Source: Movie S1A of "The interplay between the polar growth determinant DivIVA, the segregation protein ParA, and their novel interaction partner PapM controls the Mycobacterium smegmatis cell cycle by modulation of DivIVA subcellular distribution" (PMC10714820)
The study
The authors work on the rod-shaped bacterium Mycobacterium smegmatis, which grows by extending its cell poles. They study ParA, an ATPase that helps to segregate newly copied chromosomes, together with the polar growth protein DivIVA and a further protein, PapM, using deletion strains and live fluorescence microscopy.

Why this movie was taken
It is the control for a comparison with a strain lacking papM. The cells lack their own parA gene and instead make EGFP-ParA from an introduced copy; papM is intact. Green is EGFP-ParA. The magenta layer is probably the transmitted-light (DIC) image, but the available text does not state this. Cells grew in liquid medium in a microfluidic chamber at 37°C and were imaged every 10 min; the printed clock runs from 0 to 240 min over 25 frames. Single panel. Scale bar 5 µm.

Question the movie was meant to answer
Where is EGFP-ParA in the cell, and does its distribution change as the cell grows and goes through its cell cycle?

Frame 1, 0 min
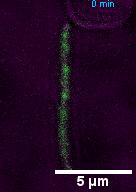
This rod is a mycobacterium that lengthens by inserting new wall at its poles, where DivIVA organises growth, while it copies and separates its chromosome along the same axis. From other work, ATP-bound ParA dimers bind DNA non-specifically, and ParB, assembled on parS sites near the replication origin, stimulates ATP hydrolysis and releases them. The origin complex thus follows the retreating ParA toward a pole. Mycobacterial ParA also interacts with DivIVA (PMC9298525), which can hold a pool of it at the growing tip. Here EGFP-ParA is the only ParA and PapM is present, so the movie can show how ParA normally divides its time between tip and cell body.

At the start, ParA is spread in uneven patches along the rod, with no dominant polar cap. It is concentrated in a patch just inside the pole beside the chamber structure and in two clusters nearer the middle, while the other half carries a weaker, more continuous signal and both extreme tips are dim. The patches probably reflect ParA on nucleoids, though DNA is unlabelled. At about 9.5 µm, the rod is probably late in its cycle, or already two unseparated sisters; the dim gaps alone cannot establish a septum.

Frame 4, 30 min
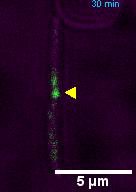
ParA is gathering, dispersing and regathering beside the midcell gap, and the rod now behaves like two compartments, probably sisters just divided by a septum there. By 10 min ParA had gathered at the midcell end of the half nearer the chamber structure and in a cap near the other half's outer pole. Both concentrations had dispersed by 20 min, leaving faint patches and a clear gap between the halves. By 30 min ParA is again concentrated at the first half's midcell end, about 0.5 µm from the gap, tapering along the body while that half's outer part is nearly empty.

The authors' arrowheads follow this site at 10 and 20 min and change style at 30 min, which suggests that they treat it as the division site, though their meaning is not given. In earlier work, M. smegmatis ParA accumulates at midcell just before division and then near the new poles that the septum creates (PMC6007833). The cluster beside the gap at 0 min may therefore have been at this nascent pole, rather than on a nucleoid as I suggested.

Regathering within 10 min probably reflects exchange of an existing pool through ATP-dependent DNA binding and release, perhaps with recapture by DivIVA. Summed signal in that half fell by more than half by 20 min, probably through focus or bleaching, so total ParA cannot be followed here. Ten-minute sampling cannot establish an oscillation.

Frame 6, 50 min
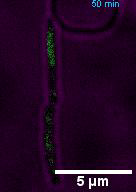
ParA in the sister beside the chamber structure has switched ends. The concentration at its midcell end dissolved by 40 min, leaving ParA spread in two stretches with a narrow gap. By 50 min it fills the outer stretch, while the inner part is almost empty. Because the accumulation stops near that earlier gap and leaves the tip dim, it is probably ParA bound along one nucleoid or nucleoid lobe, rather than a DivIVA-held polar cap. ParA released from DNA could rebind cooperatively on the other side, perhaps where ParB activity is lower; DNA and ParB are unlabelled.

The other sister does not mirror this switch: its ParA stays in broad patches with no strong cap. That independence, and the sideways offset now visible at the junction, strengthen the case for two compartments beginning to separate mechanically. The end-to-end reversal fits oscillation, though still without a measurable period. A focus change at 50 min makes brightness comparisons unreliable, but not the relocation.

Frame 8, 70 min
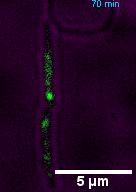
ParA in the sister beside the chamber structure has swung back to its midcell end, reversing the previous switch. At 60 min it was shared between an outer patch and a broader inner stretch. By 70 min the outer end has emptied, and ParA forms a compact focus near the junction with a diffuse tail along the body. The intermediate spread fits release and rebinding of existing molecules, and this return strengthens the case for oscillation, although the timing is still too coarse for a period.

Two states probably coexist: ParA loosely bound along DNA, and a denser pool held near the new pole, perhaps by DivIVA. The focus lies slightly inside the junction, so an association with the ParB-origin complex is also possible. The tail now crosses the sharp edge seen at 50 min, so that edge need not have marked a nucleoid boundary, as I suggested.

The other sister passes from several patches to one main patch inside its junction end, with weaker ParA beyond; it remains attached.

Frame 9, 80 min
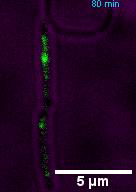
ParA in the sister beside the chamber structure has switched ends again, this time within one 10-min interval. The compact focus near the junction is gone and that end is almost empty. ParA now fills the outer half, brightest about 2.5 µm outward from the old focus, with a weak tail toward the middle. Earlier swings took about 20 min and passed through a visible spread state, so the switching is either irregular or too fast for this sampling to follow.

The densest patch lies well inside the body, and the outer tip stays dim. This favours ParA rebinding along DNA, perhaps near a ParB-origin complex, over capture by DivIVA at the old pole. The patch could also be ParA caught in transit.

The other sister keeps its patch inside its junction end, with faint ParA beyond. One sister thus empties its junction end while its neighbour does not, which again suggests separate ParA pools across a closed septum.

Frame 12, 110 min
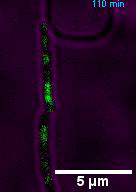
ParA in the sister beside the chamber structure keeps shuttling, passing through partial states before reaching the junction half again. By 90 min it is split among several patches, with the brightest near the junction. By 100 min the balance has tipped back outward, and by 110 min most ParA fills the junction half, peaking about 1 µm inside the end. These uneven swings fit fast oscillation undersampled at 10 min, or irregular hopping.

ParA also returns to one internal site: the small focus left behind at 110 min lies about where the brightest patch was at 80 min. That site is perhaps a nucleoid region or origin complex that repeatedly retains ParA, rather than molecules caught in transit, as I suggested at 80 min.

The other sister's ParA is mobile too. Its junction-side patch disperses by 90 min, reappears by 100 min and is broader and further inside by 110 min, so this pool is less static than my earlier notes implied. The sister beside the chamber structure shows no lasting polar cap. The other sister shows none at its junction end, but its outer tip has left the field since 90 min, so a cap there could be missed. The two remain attached.

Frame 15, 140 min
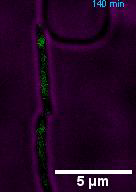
ParA in the sister beside the chamber structure crosses back to the outer half within one interval, then stays there for two consecutive samples. By 120 min it is densest about 1.5 µm from the outer tip, leaving only a small remnant near the junction. By 130 min it stretches inward to about midbody, with the junction half nearly empty. By 140 min ParA has split into a compact focus about 1 µm inside the outer tip and a diffuse inner stretch that stops short of the junction. This probably catches a return swing in progress: molecules released from the outer pool are rebinding DNA further in, while the focus is held near the old pole, perhaps by the origin complex or DivIVA.

The internal site I proposed at 110 min is dim at 140 min, so it is not a constant anchor.

The other sister's ParA spreads thinly, regathers toward its junction end by 130 min, then leaves a weak focus there. The sisters remain joined, without clear elongation over this interval.

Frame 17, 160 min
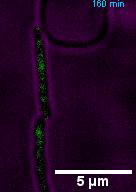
ParA in the sister beside the chamber structure leaves its outer focus but does not gather at the junction end. By 150 min the focus has dissolved, and ParA spreads through most of the body with a slight concentration about 1.5 µm inside the junction end. This supports the inward swing I inferred at 140 min. By 160 min, however, ParA is broken into patches along the rod, strongest near midbody, so that swing either stalled or had already begun to reverse. ParA rebinding DNA at several places would explain this better than capture at one pole. The patches may mark nucleoid lobes or separated origins, but without labelled DNA or ParB that is a guess.

The other sister does the opposite: its ParA broadens, then condenses by 160 min into a bright focus about 1 µm inside its junction end. That site has held ParA in all three samples, suggesting local retention, perhaps by the origin complex. The sisters remain attached, with no clear elongation.

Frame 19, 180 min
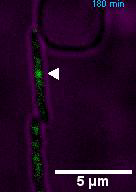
ParA in the sister beside the chamber structure stops swinging between ends and gathers at midcell. By 170 min the patches have merged into one central cluster, which the authors' arrowhead marks in the same style as the first division site at 10 to 20 min. By 180 min this is a tighter focus about 2.8 µm from the outer tip of a roughly 6 µm cell, with weak flanking signal and little ParA at either end. It lies near the 160 min midbody patch, so that scatter was probably the start of gathering.

This focus may be ParA captured by DivIVA at a forming septum, the next new poles; midcell accumulation shortly before division is known for M. smegmatis ParA (PMC6007833). ParA on central DNA or near an origin complex could look the same, and no septum is visible. The two sisters together now exceed the starting length of about 9.5 µm, so another division is plausible.

The other sister's focus shifts inward by 170 min, then breaks into several patches, one of the strongest about 2.5 µm inside its junction end. This weakens my suggestion of fixed retention. The slightly overlapping ends suggest advancing separation.

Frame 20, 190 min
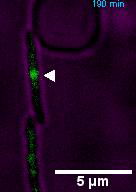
ParA in the sister beside the chamber structure is now held at midcell rather than shuttling. The focus stays about 2.8 µm from the outer tip and becomes denser and more compact, while the flanking patch on its outer side fades and the junction half is nearly empty. ParA has probably been drawn from the flanks into this site, where molecules are retained longer than they were at either end.

Three successive samples near one place, 170 to 190 min, are hard to reconcile with a chance stop in the earlier swings. The focus spans the cell's width just short of its geometric middle, which fits capture by DivIVA at a developing septum. No constriction is visible, however, and a centrally placed origin complex remains possible.

The other sister loses its junction-side patch, and its ParA forms a weaker, more continuous stretch, brightest further inside. Its tip now looks rounded and lies alongside its neighbour's, so the two cells are probably sliding past each other as they separate and grow.

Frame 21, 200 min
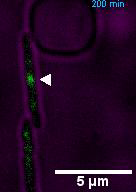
ParA in the sister beside the chamber structure now behaves as two pools: one held at midcell, the other still mobile around it. The midcell focus keeps its place for a fourth sample, about 3.1 µm from the junction end, though it is slightly looser and no longer fills the width as evenly. Meanwhile the weak flanking ParA has changed sides: the outer half has dimmed, and a diffuse patch has appeared in the junction half, about 1.5 µm inside its end. My 190 min wording, that ParA was held rather than shuttling, was therefore too absolute.

Persistence at midcell while the flanks exchange fits a local binding site, probably DivIVA at a developing septum, with free ParA still rebinding DNA on either side. There is still no constriction to confirm a septum.

The other sister regains a small focus about 1 µm inside its junction end, where ParA gathered at 140 to 160 min, with a thin stretch beyond. That site may recapture ParA intermittently, but it does not hold it as the neighbour's midcell does.

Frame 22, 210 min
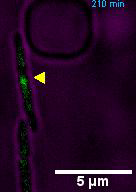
ParA still holds at midcell in the sister beside the chamber structure, but now lies unevenly about that site. The focus sits about 3.2 µm from either end, a fifth sample near the geometric middle. It stops sharply against a dim gap on its outer side and trails continuously into the junction half. Weak ParA has also reappeared in the outer half beyond the gap, so the flanks are still exchanging.

One reading is that a septum is closing at the gap and leaving most of the midcell ParA with the junction-side daughter, at its nascent pole. The authors' arrowhead, aimed near the focus's outer edge, changes style as it did at 30 min beside the first junction, 180 min earlier. That suggests the same stage one cell cycle later, though its meaning is not given. The rod bends slightly more at midcell, but no constriction is visible, and ParA spilling from the focus onto nearby DNA could look the same.

The other sister is probably starting to divide: its outline pinches in from both sides about 2.5 µm from its junction end, from roughly 0.65 to 0.48 µm wide. ParA had formed a patch near this site at 180 and 190 min. It now forms thin patches on either side of the pinch, and the focus nearer the junction end is lost.

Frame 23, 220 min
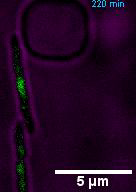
ParA in the sister beside the chamber structure stays near midcell for a sixth sample, but the compact focus has broadened along the axis into a body over 1 µm long. Its densest part now extends slightly toward the junction, with its peak about 3.2 µm from the outer tip. The long tail has shortened, leaving the junction end nearly empty apart from a speck, so ParA has probably regathered from that tail. A DivIVA-held pool at a nascent pole could be spreading onto adjacent DNA; a ParB-origin complex moving off centre would look similar.

Weak ParA now partly occupies the gap on the outer side, which weakens my 210 min suggestion that the gap marked a closing septum. In this sister division remains unproven, with no clear constriction and no new junction.

The other sister keeps its pinch about 2.4 µm inside its junction end, and ParA condenses into stronger patches on either side, about 1.8 and 3 µm inside, separated by a dim gap at the pinch itself. A closing septum with one ParA pool per daughter now explains this better than two nucleoid lobes in one compartment. Neither patch is pressed against the constriction, so ParA there is probably on DNA or near an origin complex rather than on the new poles.

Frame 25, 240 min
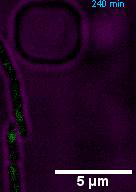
ParA in the sister beside the chamber structure has left midcell after being held there for about an hour. The focus was still compact at 230 min, its seventh sample, so most of the release took 10 min or less. ParA now forms a weaker patch about 1.4 µm inside the junction end, with thin signal along the body and a small outer patch. Summed signal has dropped by about half, more than loss of the outer tip from view explains; ParA spread too thinly to display could account for it.

The rod may be dividing as ParA leaves. It now bends by nearly 20° just outward of where the focus sat and looks narrower there, about 0.5 against 0.63 µm, with little ParA at the bend. A septum acting as a hinge would explain this, and ParA release would then accompany the separation of daughter pools. It rests on one frame, and the chamber structure could also bend the rod, so renewed shuttling in an undivided cell remains possible.

The other sister keeps its constriction about 2.5 µm inside its junction end for a fourth sample, now moving with the cell. ParA has gathered about 0.9 µm inside that end, with another patch beyond the constriction and little between them. This is probably a septum, with the two patches in separate daughter compartments.

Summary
ParA ATPases separate chromosomes by cycling on and off DNA: ATP-bound ParA binds DNA, and ParB at the origin releases it. In mycobacteria, DivIVA can also hold ParA at growing poles. This movie shows only ParA; DNA, ParB and DivIVA are inferred. At 0 min ParA lay in patches along a rod of about 9.5 µm, probably two sisters being divided by a septum. ParA gathered beside the midcell gap at 10 and 30 min. The sisters' ParA pools then moved independently and their ends slid past each other. In the sister beside the chamber structure, ParA gathered toward one end, spread and regathered toward the other, with switches by 50, 70, 80, 110 and 120 min. It broke into patches at 160 min, condensed near midcell by 170 to 180 min, stayed there through 230 min, and had largely left by 240 min, when the rod was bent near that site. That cell lengthened from roughly 5.3 to 6.5 µm by 220 min. The other sister's ParA repeatedly gathered and dispersed in the part that stayed in view. From 210 min its outline narrowed about 2.5 µm inside its junction end, probably at a new septum, with ParA on both sides.

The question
The movie answers partly. EGFP-ParA is dynamic: it spreads in patches, concentrates toward one cell end, or sits near midcell. Its distribution clearly changes over time. The 50, 70, 80, 110 and 120 min frames show switching between halves; 170 to 230 min show sustained midcell localisation. The authors' arrowheads mark the first division site at 10 to 30 min and this midcell site at 170 to 210 min, changing style at 30 and 210 min. The 180 min spacing suggests the same stage in successive cycles, though the arrowheads are not explained. This fits a shift from end-to-end shuttling to midcell retention before division, and agrees with earlier work in which ParA accumulates at midcell just before division and then near the new poles (PMC6007833). Cell cycle stage remains inferred, because only one cell shows the long retention and DNA is unlabelled. Ten-minute sampling cannot give an oscillation period. PapM's role cannot be read from this control alone.

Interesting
First, ParA seems to switch from shuttling to midcell retention for about an hour, then releases within about 10 min. The site could be a septum where DivIVA arrives, or a central origin complex. In the same study's wild-type DivIVA movie, faint midcell DivIVA appears before a cell bends at that site and then stays at both new poles, so DivIVA is a plausible holder. I am confident of the retention, but unsure of its cause. Imaging EGFP-ParA with labelled DivIVA, ParB and a septal marker such as FtsZ would separate these, and the known ParA substitution that abolishes DivIVA binding (PMC9298525) would test capture.

Second, ParA often peaks 0.5 to 1 µm inside a cell end, leaving the tip dim, whereas DivIVA in the same study sits at the extreme poles. This suggests binding to DNA or an origin complex more than to the pole itself. Confidence is moderate; ParB and nucleoid labels, with a DNA-binding mutant, would test it.

Third, the other sister narrows from 210 min at a site where ParA had formed only a weak patch at 180 and 190 min. Prolonged, strong retention may therefore not be required for division. Confidence is low, since that cell's outer tip leaves view from 90 min; a membrane dye and many lineages imaged every minute would test it.

